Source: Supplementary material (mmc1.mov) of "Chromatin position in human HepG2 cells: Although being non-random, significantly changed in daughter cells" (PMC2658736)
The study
The authors photoconvert chosen chromatin regions in living HepG2 cells stably expressing histone H4 fused to Dendra2, then follow the labeled chromatin by time-lapse confocal imaging from mother cells into the next interphase of their daughter cells.

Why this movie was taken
It follows nucleolus-associated chromatin. In selected mother cells, chromatin in the closest vicinity of nucleoli (located by bright field) was converted with a 405 nm laser. Green is non-converted H4-Dendra2 (overall chromatin); red is converted H4-Dendra2 (the labeled chromatin); conversion partly bleaches the green. Single merged panel. Cells were only partially synchronized (thymidine block, released about 4 h before labeling), and one mother cell was labeled at the onset of mitosis. Snapshots are 30 min apart and cover 15 h. In the related time-lapse figure the focal plane is fixed, so nucleoli may leave and re-enter focus; this probably applies here too. No scale bar or clock is visible in the supplied frames.

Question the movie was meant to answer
How is the labeled chromatin distributed, relative to nucleoli and within the nucleus, over time in mother cells and in their daughters?

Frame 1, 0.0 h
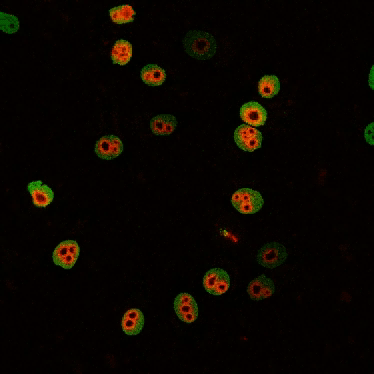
These HepG2 nuclei carry histone H4-Dendra2 throughout their chromatin, so the one to four dark cavities inside most of them are nucleoli, where rRNA is made and ribosomes are assembled and where histone is sparse. Around nucleoli, other cell types typically keep rDNA-flanking heterochromatin, some centromeres and other silent, late-replicating regions. Core H4 is known to exchange slowly, so converted H4 should act as a tag on the chromatin itself: if it moves, chromatin has probably moved. Interphase chromatin normally shifts only locally, whereas mitosis disassembles nucleoli and condenses every chromosome. The experiment asks whether daughters restore the mother's arrangement.

At the start, nearly all labeled nuclei are in interphase, with intact nucleoli wrapped in shells of converted chromatin and mostly non-converted chromatin extending to the nuclear periphery. Where nucleoli lie close together, their shells merge into one domain. The label is less selective in the two uppermost nuclei, where it fills much of the section. Unconverted nuclei at the field edges serve as controls. One compact, mostly converted bar without nucleoli could be a metaphase plate seen edge-on, perhaps the cell labeled at mitotic onset, though a dying cell or debris is possible; later frames should decide.

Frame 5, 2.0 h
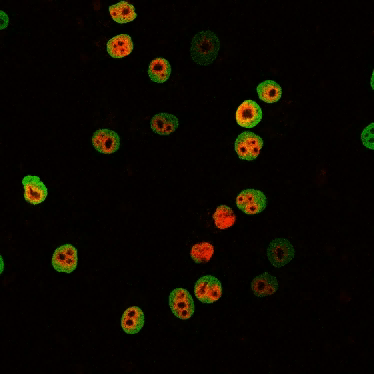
The mitotic cell has divided, which settles the earlier doubt: the compact bar was a living metaphase plate. Within the first half hour its sister chromatids separated into two chromatin masses, which then rounded and enlarged as their chromosomes decondensed. Both daughters are mostly converted with a minor non-converted patch at one edge, as expected if sister chromatids carry labeled H4 to both and neighboring chromosomes stay roughly grouped. Neither shows a clear large nucleolus yet; small dark spots could be nucleoli re-forming. Because nearly the whole plate was converted, this pair says little about perinucleolar chromatin.

The other labeled cells remain in interphase, and their label stays around the nucleoli. Some nuclei turn, carrying nucleoli and shells together, so the chromatin probably moves with the nucleus rather than dispersing. Non-converted signal rises by up to about a third in several labeled nuclei. Newly made H4-Dendra2 entering replicating chromatin would do this, but an unconverted nucleus at the field edge brightens by about a quarter and another hardly at all, so focus or overall brightness could explain much of the rise.

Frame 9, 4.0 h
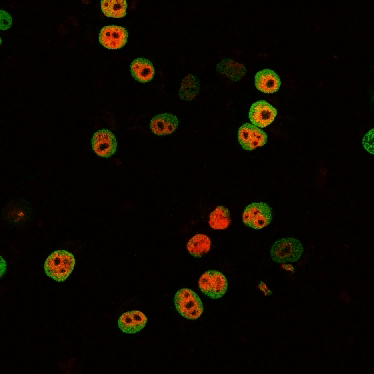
Two perinucleolarly labeled mother cells enter mitosis, giving the first real test of what happens to this chromatin. The faint nucleus near the upper group condenses into prophase threads by 2.5 h, yet converted threads still border its nucleolus while non-converted ones line the periphery. By 3.0 h only a small group of condensed chromosomes, with both forms of H4, lies in the focal plane; two narrow chromatin masses follow by 3.5 h and swell by 4.0 h as daughter nuclei decondense. The shell therefore outlasts the first condensation and is lost later in mitosis. A faint nucleus at lower right follows about half an hour behind: at 3.0 h its condensing chromatin is still converted on one side and non-converted on the other, and by 4.0 h two compact sister masses have separated. All four daughters carry both forms of H4, so labeled chromatin reached both sisters. In the swelling pair the label is patchy, with no obvious nucleolus or shell yet, though weak signal and focus limit this reading.

An unconverted nucleus at the field edge now has threadlike chromatin, probably prophase. The lobed nucleus opposite abruptly leaves focus, perhaps rounding for mitosis. The earlier pair shows clearer dark spots, consistent with nucleoli re-forming. Remaining interphase nuclei keep their shells.

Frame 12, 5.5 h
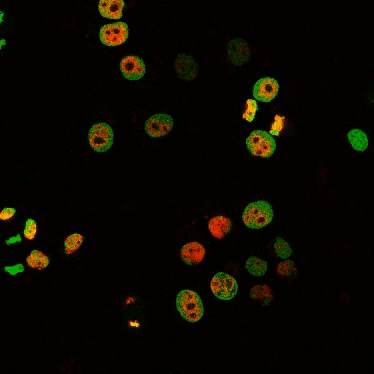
A wave of mitosis now runs through the field, probably reflecting the thymidine release. Unconverted edge cells divide too, so conversion is not what triggers it. In the upper-right group, the middle nucleus is in prophase at 4.5 h, its nucleolus fading but its converted chromatin still central and its non-converted chromatin still at the rim. It forms a metaphase plate by 5.0 h, with both forms brought together, and two separated sister masses by 5.5 h. The shell thus survives condensation and is lost by metaphase, while its converted H4 stays on the chromosomes and reaches both sisters. Non-converted chromatin is concentrated in patches along their edges and ends.

The left-edge cell was indeed rounding for mitosis: its daughters are strongly polarized, with converted and non-converted chromatin on different sides. The neighboring pair, metaphase at 4.5 h, is already decondensing with patchy label and no clear shell around a large nucleolus. The second faint nucleus at lower right also goes from prophase at 4.5 h to separated sisters at 5.0 h and small daughters at 5.5 h. Chromosome neighborhoods probably persist partly while perinucleolar geometry is lost.

Below, one labeled cell separates its chromatids and another enters prophase with its converted chromatin still around its fading nucleoli. Remaining interphase cells keep their shells.

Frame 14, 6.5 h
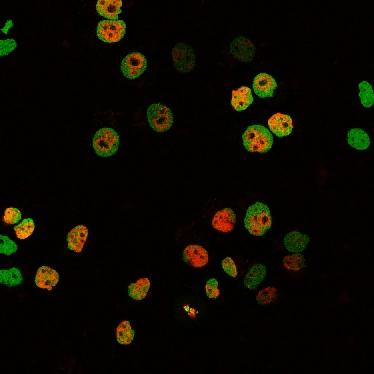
Labeled chromatin is being redistributed as daughters rebuild their nuclei. In the upper-right group, the sister masses become rounded nuclei with small dark spots, probably re-forming nucleoli, by 6.0 h and keep swelling to 6.5 h. Converted H4 now fills most of each section and reaches the nuclear edge, where the mother had mainly non-converted chromatin; intact shells in the two flanking interphase nuclei make the contrast clear. The lower-left pair likewise decondenses into patchy nuclei without an obvious shell.

The prophase cell shows how patches arise: its metaphase plate at 6.0 h has more non-converted chromatin toward one end and more converted toward the other, and at 6.5 h both daughters keep that order in roughly the same orientation. Sister chromatids probably carry along their neighbors' positions across the plate. The left-edge daughters also stay polarized.

The neighboring elongated cell goes from visible nucleoli to compact mitotic chromosomes within half an hour. Other interphase cells mostly retain their shells.

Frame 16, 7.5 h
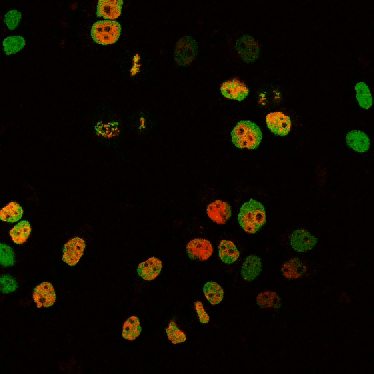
Four more perinucleolarly labeled cells enter mitosis almost together, so most of the mother shells present at the start are now gone. The right-hand cell of the upper-right group goes from an intact shell to condensed prophase chromatin with no clear nucleolus by 7.0 h, then to separated sister masses by 7.5 h. Its counterpart in the central group reaches a small plate over the same time. Two neighbors keep nucleoli and shells until 7.0 h, yet by 7.5 h one has formed a plate and the other a scatter of condensed chromosomes, where converted and non-converted segments are interspersed. The shell probably included pieces of many chromosomes, which mitosis rearranges.

The elongated cell passes out of focus and yields two daughters with intermixed label. The recent daughters enlarge and show clearer nucleoli, but converted H4 remains patchy and reaches the nuclear edge. The earliest pair still keeps its non-converted edge patches, suggesting little large-scale mixing after decondensation.

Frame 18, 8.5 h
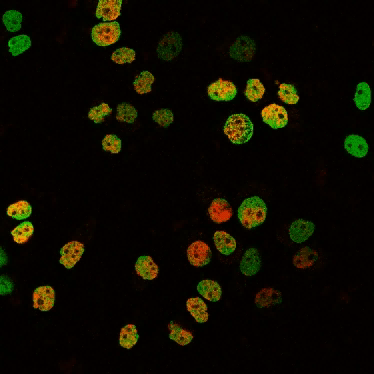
The central group completes three divisions, and none of its new nuclei shows a converted shell around a nucleolus. The metaphase plate separates its sister chromatids by 8.0 h, and both masses decondense into small nuclei by 8.5 h. The scattered prometaphase chromosomes likewise become two compact masses, then nuclei, so segregation and early decondensation each fit within about half an hour. All six daughters carry interspersed converted and non-converted H4.

The left nucleus of the upper-right group repeats, most clearly so far, what earlier prophases showed. At 8.5 h its chromatin has condensed into threads, yet converted H4 still surrounds the fading nucleoli while non-converted threads line the periphery. Condensation alone therefore preserves the shell; chromosome movement after envelope breakdown probably scatters it.

Its recently divided neighbors rebuild nucleoli amid patchy label. A chromatin speck beside one daughter may be a micronucleus. The large lower interphase nucleus keeps its shells.

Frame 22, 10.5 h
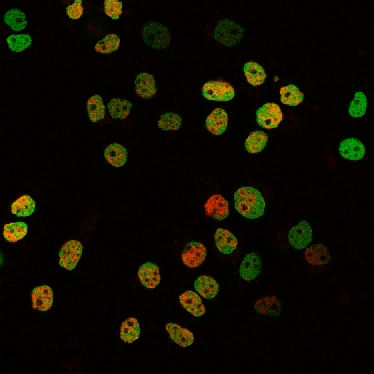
The left nucleus of the upper-right group completes the test set up by its prophase. Its shell is gone by 9.0 h, when a metaphase plate holds converted and non-converted chromatin closely mixed. By 9.5 h the two daughters are already decondensing, and by 10.5 h they have enlarged with label spread to the nuclear edge. The shell therefore disappears between late prophase and metaphase, probably as chromosomes congress to the plate.

The uppermost cell also divides. Its lower neighbor has condensed by 10.0 h, with two small bright clumps lying apart from the main mass, then leaves focus.

The large undivided nucleus is the strongest contrast: it turns about a third of a turn, mostly after 9.0 h, yet converted H4 still wraps its nucleoli and non-converted chromatin remains opposite. In interphase the whole arrangement moves together. In the central daughters, nucleoli grow clearer but are bordered by mixed chromatin, so re-forming a nucleolus does not gather the mother's perinucleolar label. The possible micronucleus persists, separate from the nearby daughter.

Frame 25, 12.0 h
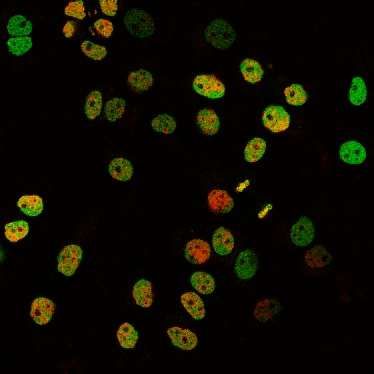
The large undivided nucleus, which held the last clear mother shell, finally divides and loses it. At 11.0 h converted H4 still surrounds its nucleoli inside a mostly non-converted periphery. By 11.5 h the chromosomes form a metaphase plate with both forms of H4 interspersed along it, and by 12.0 h two compact sister masses have separated, both carrying both forms. Waiting hours longer to divide did not protect the arrangement, so its loss probably follows from mitosis rather than elapsed time.

The uppermost group shows probable faulty segregation. The cell that condensed by 10.0 h shows only bright specks at 11.0 h, so it spends at least an hour in mitosis. By 11.5 h it has two daughters, one only partly in focus, with fragments beside the other on the side facing its sister. Two further fragments lie off that axis, between the daughters of the earlier uppermost division, so their origin is uncertain; the misplaced clumps at 10.0 h make the later cell a likely source. Lagging or broken chromosomes fit; replication stress from thymidine, damage from 405 nm light or the cancer line's own instability are possible causes.

Older daughters have clear nucleoli, yet their patches stay mixed or polarized. The converted share beside their nucleoli is almost the same as in the rest of the nucleus, so no shell re-forms.

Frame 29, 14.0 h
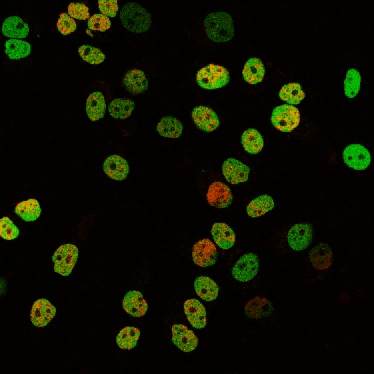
The last daughters rebuild their nuclei without restoring the mother's shell. Their sister masses decondense within half an hour, the lower one nearly tripling its 12.0 h area by 12.5 h. Growth then slows as nucleoli become clear, from about 13.0 h in the upper daughter. Converted H4 reaches the nuclear edge but is not evenly mixed: the lower daughter stays richer in non-converted chromatin at one end throughout, and its sister shows a weaker bias in a similar direction, so some neighborhoods probably survived division even though the shell did not. The upper daughter has a small protruding lobe at 12.5 h that is drawn in, though its outline is still angular at 14.0 h.

No new mitosis appears, so the synchronized wave has apparently passed. Older daughters shift and turn, yet the left-edge pair remains polarized and the first pair keeps its non-converted edges, so interphase still does not mix chromatin on a large scale. Daughters look relatively richer in non-converted H4, but right-edge unconverted nuclei brighten to a similar extent while converted signal fades by about a tenth. Bleaching or dilution of converted H4, plus brightness shifts, could therefore account for this without new histone.

In the uppermost group, the daughters of the faulty division fill out while a clump persists beside one of them, possibly a forming micronucleus; other fragments may have joined nuclei or left focus.

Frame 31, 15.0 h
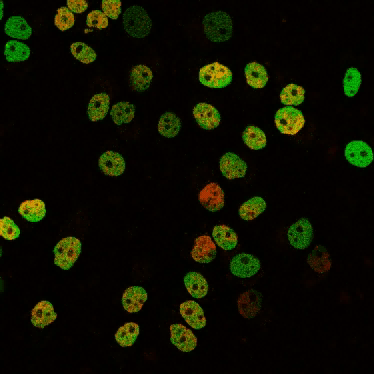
The daughter nuclei are now settled in interphase, keeping the chromatin arrangement they inherited from mitosis and not restoring the mother's. No cell divides. In the upper-right group, a round, polarized nucleus turns slightly one way by 14.5 h, then about 60 degrees the other way by 15.0 h: its large nucleolus and the converted patch on the other side swing round together. In that last half hour the nucleus touching it turns about 45 degrees in the opposite direction, also with its pattern intact. The neighbors might be mechanically coupled, but one opposed turn cannot show this. This extends to daughter nuclei what the undivided mother showed, that nuclei turn without mixing their chromatin. The left-edge daughters stay polarized, and the dark nucleoli elsewhere are still bordered by mixed chromatin. The clump from the faulty division remains outside its neighboring nucleus, favoring a micronucleus.

Overall, perinucleolar chromatin kept its place through interphase and early prophase but was scattered by mitosis, probably because chromosome order on the plate, not proximity to nucleoli, sets daughter positions. Later regrouping, or contacts outside this focal plane, cannot be excluded.

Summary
H4-Dendra2 stays on chromatin long enough for converted histone to show where labeled chromatin goes. At 0 h, almost every labeled interphase nucleus has converted chromatin around its nucleoli and mainly non-converted chromatin toward the periphery: the converted share of the signal is about 0.18 above the nuclear mean beside nucleoli and as far below it at the rim. These shells keep their place for hours, even as nuclei turn. A wave of mitoses, probably reflecting partial thymidine synchrony, runs from about 2.5 h to 12.0 h, after the cell already in metaphase at 0 h has divided. As each cell divides, nucleoli disassemble, chromosomes condense and labeled chromatin passes to both sisters. Shells persist into prophase (2.5, 4.5, 5.5 and 8.5 h) but are gone by metaphase, probably because chromosome movement to the plate rearranges them. Daughters decondense within about half an hour, enlarge and rebuild nucleoli, while the label stays patchy, mixed or polarized out to the nuclear edge. The last large shell survives until 11.0 h and is lost at division by 12.0 h. By 15.0 h the excess beside nucleoli has fallen to about 0.01, and no daughter has clearly rebuilt a shell. Non-converted signal gains on converted signal over time; new H4 may contribute, but unconverted nuclei also brighten and converted signal fades, so the movie cannot assign the cause.

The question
The movie answers this fairly clearly for the arrangement seen in one focal plane. In mothers, labeled chromatin stays around nucleoli through interphase (0.0 h, and the undivided cells at 5.5 and 7.5 h). In daughters it spreads through the nucleus, including the edge, and their nucleoli are bordered by mixed chromatin (12.0 and 15.0 h). The late-dividing cell shows the loss accompanies mitosis rather than elapsed time. This fits reports from other work that nucleolus-associated domains can relocate toward the nuclear envelope after mitosis, and lamina-associated ones to nucleoli (PMC6628108). The answer is partial for specific sequences: some labeled chromatin may still touch nucleoli, out-of-focus contacts are missed, later regrouping is possible, and falling contrast hides weak shells. The first, nearly fully converted pair is not informative about perinucleolar chromatin.

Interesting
First, the shell outlasts chromosome condensation: converted threads still surround fading nucleoli in at least four prophase cells, most clearly at 8.5 h. Remaining nucleolar or envelope attachments might hold them. The sequence is repeatable here, the cause uncertain. Imaging every minute with lamin and nucleolar markers, with and without nocodazole, would separate envelope breakdown from spindle-driven movement.

Second, some sister nuclei inherit a similar polarity, as in the left-edge pair from 5.5 h to 15.0 h and more weakly the last pair to divide, while others are finely mixed. Plate order, and how the mother's shell lay relative to the spindle axis, could explain this. Confidence is moderate; converting stripes at known angles to the spindle, imaged in 3D, would test it.

Third, one heavily converted cell in the uppermost group has clumps apart from its main chromosome mass at 10.0 h, fragments near its daughters (11.5–12.0 h) and a clump still outside a nucleus at 15.0 h, probably a micronucleus; a smaller speck beside an upper-right pair from 8.0 h may be another. Light damage, thymidine stress or the line's own instability are possible; in HeLa cells replication stress yields micronuclei from lagging chromatids or bridges (PMC2851613). Two cases cannot decide. Varying 405 nm dose and thymidine separately, then staining γH2AX, centromeres and lamin, would help.

